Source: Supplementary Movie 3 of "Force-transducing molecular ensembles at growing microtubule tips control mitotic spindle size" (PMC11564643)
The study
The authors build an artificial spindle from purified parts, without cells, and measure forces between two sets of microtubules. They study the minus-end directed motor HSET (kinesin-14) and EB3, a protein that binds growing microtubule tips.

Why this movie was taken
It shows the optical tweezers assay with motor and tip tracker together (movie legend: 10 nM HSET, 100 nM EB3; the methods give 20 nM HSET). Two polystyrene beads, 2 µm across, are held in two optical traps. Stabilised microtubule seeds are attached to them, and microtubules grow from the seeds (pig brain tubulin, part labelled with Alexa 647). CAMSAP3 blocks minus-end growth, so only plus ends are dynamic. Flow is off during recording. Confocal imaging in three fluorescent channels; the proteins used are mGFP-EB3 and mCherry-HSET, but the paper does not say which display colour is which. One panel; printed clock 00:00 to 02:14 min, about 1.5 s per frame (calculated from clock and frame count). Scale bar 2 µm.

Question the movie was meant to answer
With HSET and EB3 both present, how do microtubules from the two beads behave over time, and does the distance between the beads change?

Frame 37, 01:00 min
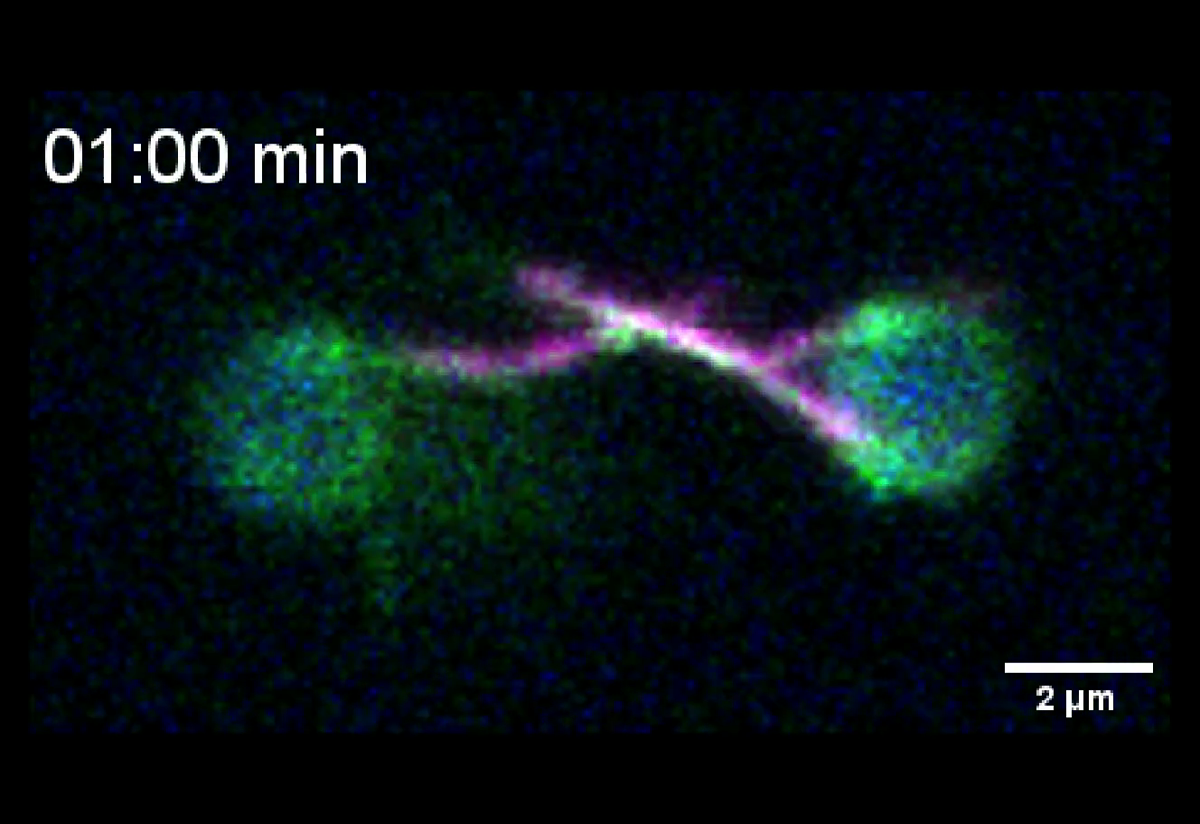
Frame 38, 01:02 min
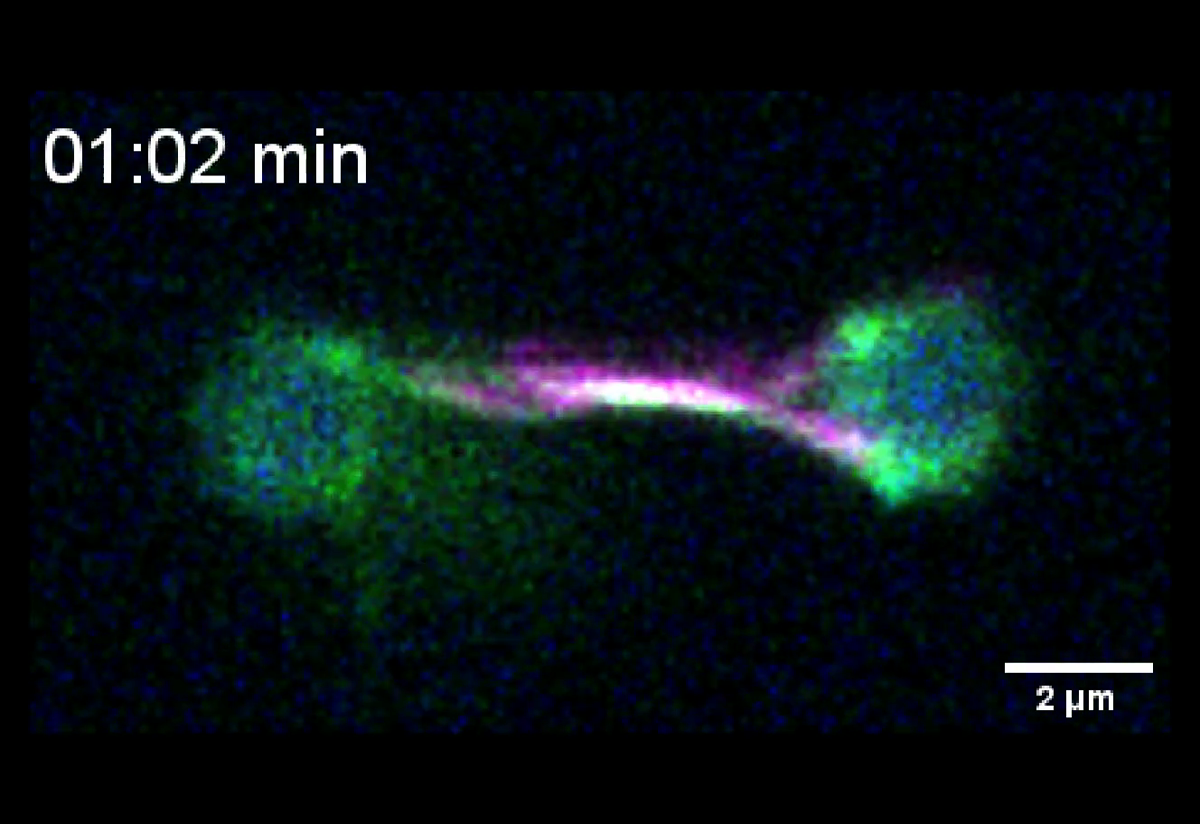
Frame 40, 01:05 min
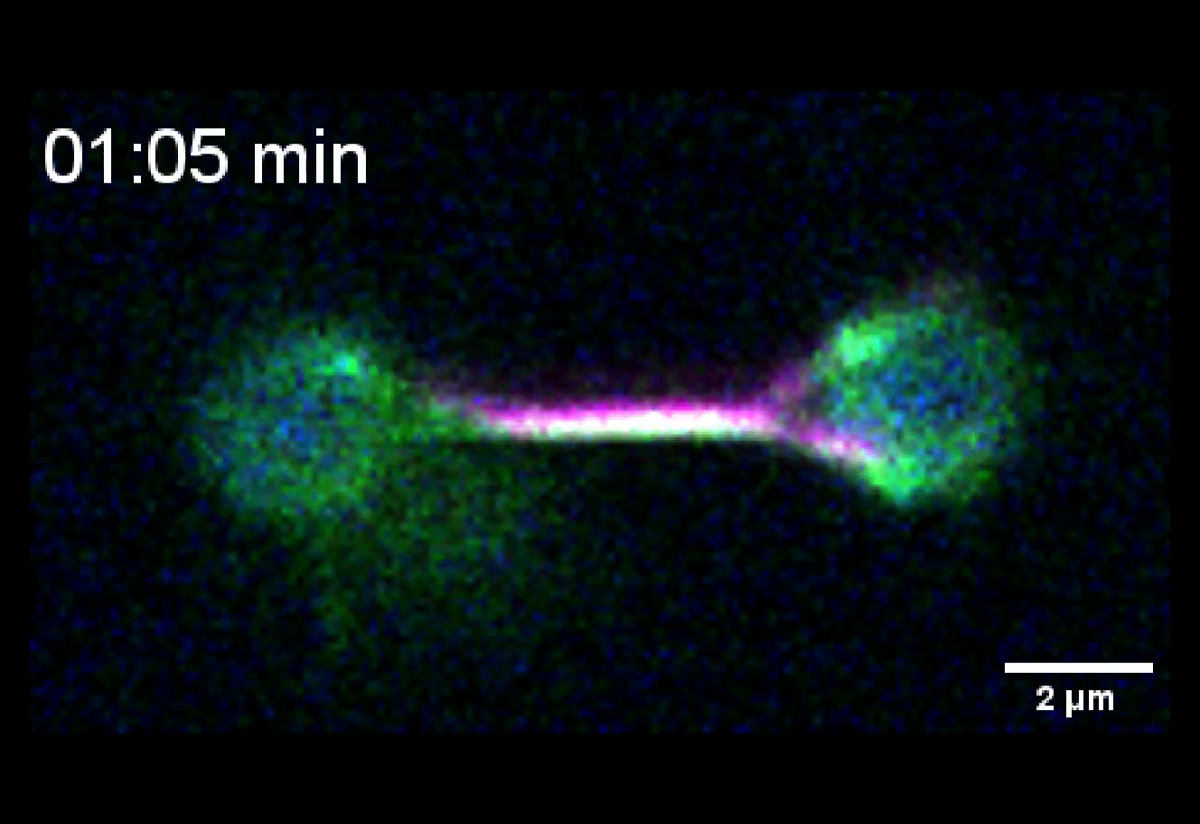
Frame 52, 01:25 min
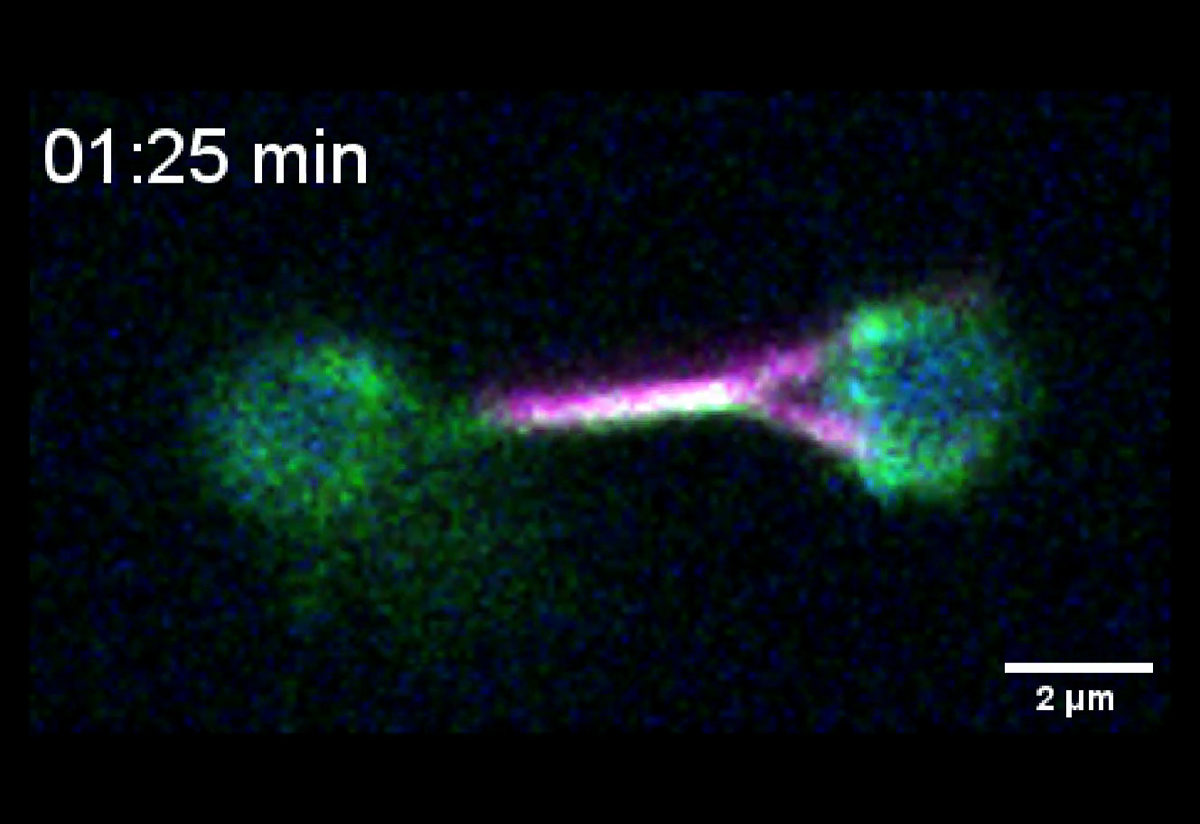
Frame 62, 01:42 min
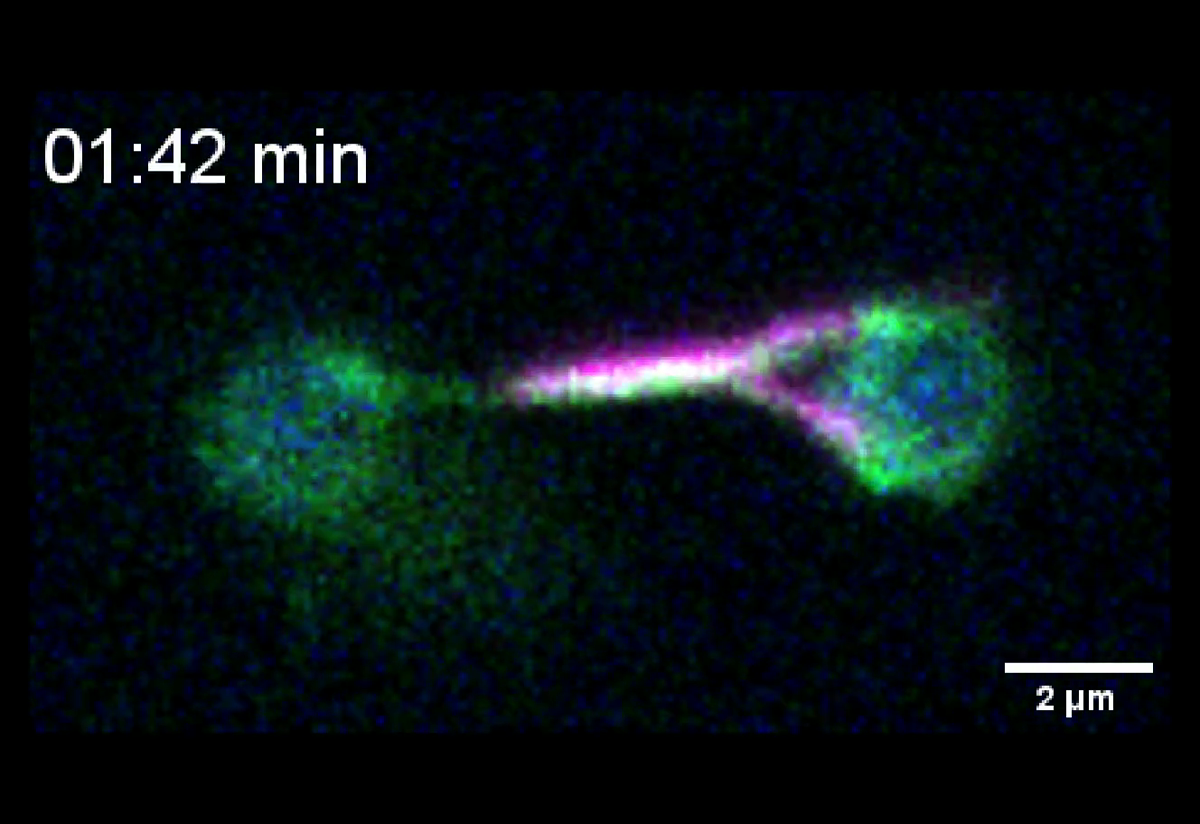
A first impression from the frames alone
One filament signal vacates the left anchor about 40 s before the link appears to fail. Seen: the filament-dominant signal reached close to the left bead early on, but its end retreats from about 0.4–0.7 µm to about 1.7 µm from the bead between 01:05 and 01:42. A faint strand with only the bead-coating signal remains in the gap, and bead separation is unchanged. Inference: the original left microtubule may have come off and been reeled toward the right bead while a second filament kept the connection. Alternatively, one labelled protein left or was carried off that lattice. The first case would be force-producing sliding without bead movement; the second would be redistribution of protein.

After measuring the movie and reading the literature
A microtubule seems hauled off its bead
In one movie of two bead-held microtubule sets, the labelled end of the left bead's microtubule moved about 1 µm away from that bead over 37 seconds, leaving a thin tubulin-poor thread, while the beads stayed about the same distance apart; motor-driven sliding is the likeliest cause but was not tested.

This is one event in one movie, and the decisive tests could not be run: speckle tracking, two tubulin colours, the force trace and confirmed channel identities.

What is seen. When the two beads' microtubules zip together at about one minute, the left one can still be followed to its bead (frames 36-39). Over the next 37 seconds its magenta end moves 0.95 µm rightwards; its distance from the bead surface grows from 0.89 to about 1.85 µm. The gap keeps a sharp green strand with almost no magenta. Green also marks microtubules in two HSET-only movies, so it is not EB3; magenta is then most likely tubulin and green HSET, an inference. EB3 is not visible on microtubules here.

Moved or lost? Total magenta falls 5%, but only 270 of the 492 units lost on the left reappear near the fork, with the bundle partly clipped. A front climbs the fork's upper arm at 25-27 nm/s on average; the rear retreats at 19-30 nm/s with wide ranges. The lower arm does not brighten. The match is not uniform: over frames 40-47 the rear moves about 0.6 µm and the front only 0.16, while over frames 47-59 each moves about 0.5 µm. So rigid sliding fits the later part; the first part needs something more, such as alignment, left-bead turning or shrinkage.

Best reading, about even odds: HSET slides the microtubule plus end first toward the right bead. The rate fits the paper's HSET walking rates. Minus-end shrinkage with separate plus-end growth, bead rotation (right bead 18 degrees) and loss of right-bead plus ends remain open. Bleaching does not explain it.

Bead edges stay equally spaced, though bead centres suggest 0.15-0.2 µm shortening that rotation could fake. Around frame 65 the link fails: the left bead turns about 65 degrees and a green strand trails the bundle. This suggests that the strand carried load. Its nature is unknown; seed peeling has no direct support, and the reader's 'second filament' is not shown.

The paper reports HSET pulling and breakage and labels this movie as pushing; in the passages and figures I opened it does not describe a microtubule hauled off its anchor. Kinesin-14 sliding of free microtubules is known (PMC7244531). There was no repeat in 2 testable movies, both without EB3. What remains is a caution: steady bead distance need not mean balanced forces.

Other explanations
1. Minus-end depolymerisation after a break near the seed, 0.17. For: the paper says microtubules break; 45% of the left red loss is not recovered at the fork; early front mismatch. Against: total red falls only 5%; it needs separate plus-end growth to explain the arm. 
2. Focus or bead rotation as main cause, 0.15. For: both beads turn; green haze out of focus near the left bead; early, fast phase coincides with left-bead turning. Against: green strand is sharp in the gap where red is gone; rotation gives about 0.2-0.3 of 0.95 µm. 
3. Plus-end shrinkage of right-bead microtubules, 0.12 as main cause. For: could account for loss at x 470-540. Against: the vanishing thin tail is traceable to the left bead in frames 36-39. 
4. Protein redistributing on a fixed lattice (reader's alternative), 0.04: depends on the inferred channel identity. 
5. Bleaching, 0.02: upper arm brightens, total nearly constant.

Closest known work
PMC11564643 (source, opened in passages): same assay, pulling and breakage mentioned; not the reel-in with a surviving strand. PMC7244531 (opened in passages), the nearest outside paper opened: kinesin-14 Ncd slides free microtubules along suspended ones; same basic motion, but stabilised free microtubules, no bead anchor, no detachment. Left as new: only one candidate case of an anchored microtubule being drawn away while the bead link survives. PMC6037785 and PMC6533735: title and abstract opening only (HSET asters; pivoting into antiparallel alignment). The source's ref. 16 on HSET sliding was searched for and not found.

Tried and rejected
Bead-centre tracking suggested 0.15-0.2 µm shortening while zipped; not claimed, not excluded. Circle fits to bead rims unstable (radius 89-124 px), template registration crashed. Half-plateau green end detection failed against bead haze. Front threshold 80 failed by picking up the dim arm, 4.8 nm/s. Speckle tracking not possible (clipping, smoothing). Seed peeling: the bright green spot on the bead stays at 159-190 without trend, so no direct support. Movie 10 as repeat rejected. After frame 65 the left end goes on retreating, but the bundle is free and swings out of plane, so not used.

